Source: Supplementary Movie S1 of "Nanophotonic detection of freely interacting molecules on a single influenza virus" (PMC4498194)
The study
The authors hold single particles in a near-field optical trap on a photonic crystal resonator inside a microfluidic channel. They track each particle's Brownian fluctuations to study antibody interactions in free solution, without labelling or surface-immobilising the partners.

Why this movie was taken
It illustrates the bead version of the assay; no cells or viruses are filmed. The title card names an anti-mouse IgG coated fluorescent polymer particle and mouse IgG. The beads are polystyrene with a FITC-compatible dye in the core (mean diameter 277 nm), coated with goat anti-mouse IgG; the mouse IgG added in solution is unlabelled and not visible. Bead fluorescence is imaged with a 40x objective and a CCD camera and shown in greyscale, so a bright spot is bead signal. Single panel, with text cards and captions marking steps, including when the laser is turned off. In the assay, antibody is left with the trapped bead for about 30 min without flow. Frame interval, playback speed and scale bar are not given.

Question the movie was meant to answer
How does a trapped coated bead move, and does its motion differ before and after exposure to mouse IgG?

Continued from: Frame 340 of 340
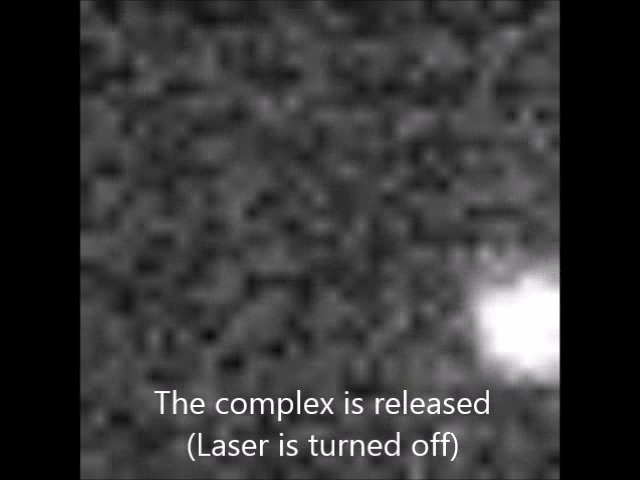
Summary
Goat anti-mouse IgG on a polystyrene bead can capture mouse IgG from solution while the near field of a photonic crystal resonator confines the bead. Thermal kicks displace it and the optical gradient pulls it back, so its spread of positions depends on trap stiffness. Bound IgG should add polarizable material and slightly raise both stiffness and drag. The core dye reports bead position, not binding.

Times are given as frames because no interval is stated. The bead stayed at one site in the sequence before IgG exposure (frames 74–169). A card from frame 170 states about 30 min in mouse IgG, which is not filmed. The bead was again confined from frame 242 to frame 300, the second image with the release caption. With the laser off, it left its site from frame 301 in steps averaging roughly 0.3 spot widths, with repeated reversals. It reached one edge of the view at frames 321–323, came back to within 0.4 widths of the trapping site at frame 327 without being held, and reached another edge at frames 333–335 and 340. It was partly out of focus around frames 326–332, then recovered. This fits Brownian motion after loss of a restoring force. Any captured IgG probably remained attached.

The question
The movie answers this partly. It shows clearly how a trapped bead moves: small jitter around one centre, without drift within either sequence (frames 74–169 and 242–300). The jitter is about 2% of the spot's width along one axis and 1 to 1.4% along the other, against about 0.9% expected from background noise. The unevenness fits a trap that is softer along one axis, though vibration may contribute. Release in frames 301–340 makes permanent sticking to the chip unlikely at that stage and supports optical confinement.

It does not show that motion differs before and after mouse IgG. The combined spread is the same in both sequences to within about 20%, and the expected narrowing is only a few percent or less. A smaller spread along the tighter axis after exposure depends on how the centre is measured, so it is not firm evidence. Saturation, exposure averaging and the unknown frame interval limit the comparison. The bead's site differs by about 0.07 spot widths between sequences, probably from drift or re-seating. No pre-IgG release is shown, and "complex" in the caption is the authors' label, not visible evidence of binding.

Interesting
1. The bead came free after the incubation (frames 301–305). Its protein coat may resist lasting adhesion to the chip. I am confident of the release, but unsure that the coat is responsible. Repeated releases of bare, coated and IgG-exposed beads would test this.

2. The spot stayed single after exposure (frames 242–340), with no visible clumping. Mouse IgG carries several epitopes for polyclonal goat antibody, so it could bridge beads; a lone bead may simply lack partners. My confidence is low, because blur could hide a doublet and none may have been nearby. Varying bead and IgG concentrations and measuring size by light scattering would show whether bridging occurs.

3. The freed bead dimmed and spread over several images, then recovered fully (frames 326–333), probably by moving vertically through focus. That would mean wall drag varies during its walk and could obscure the slight slowing from bound IgG. My confidence is moderate, since smear or noise may contribute. Calibrated three-dimensional tracking at known frame rate, with and without IgG, would test it.

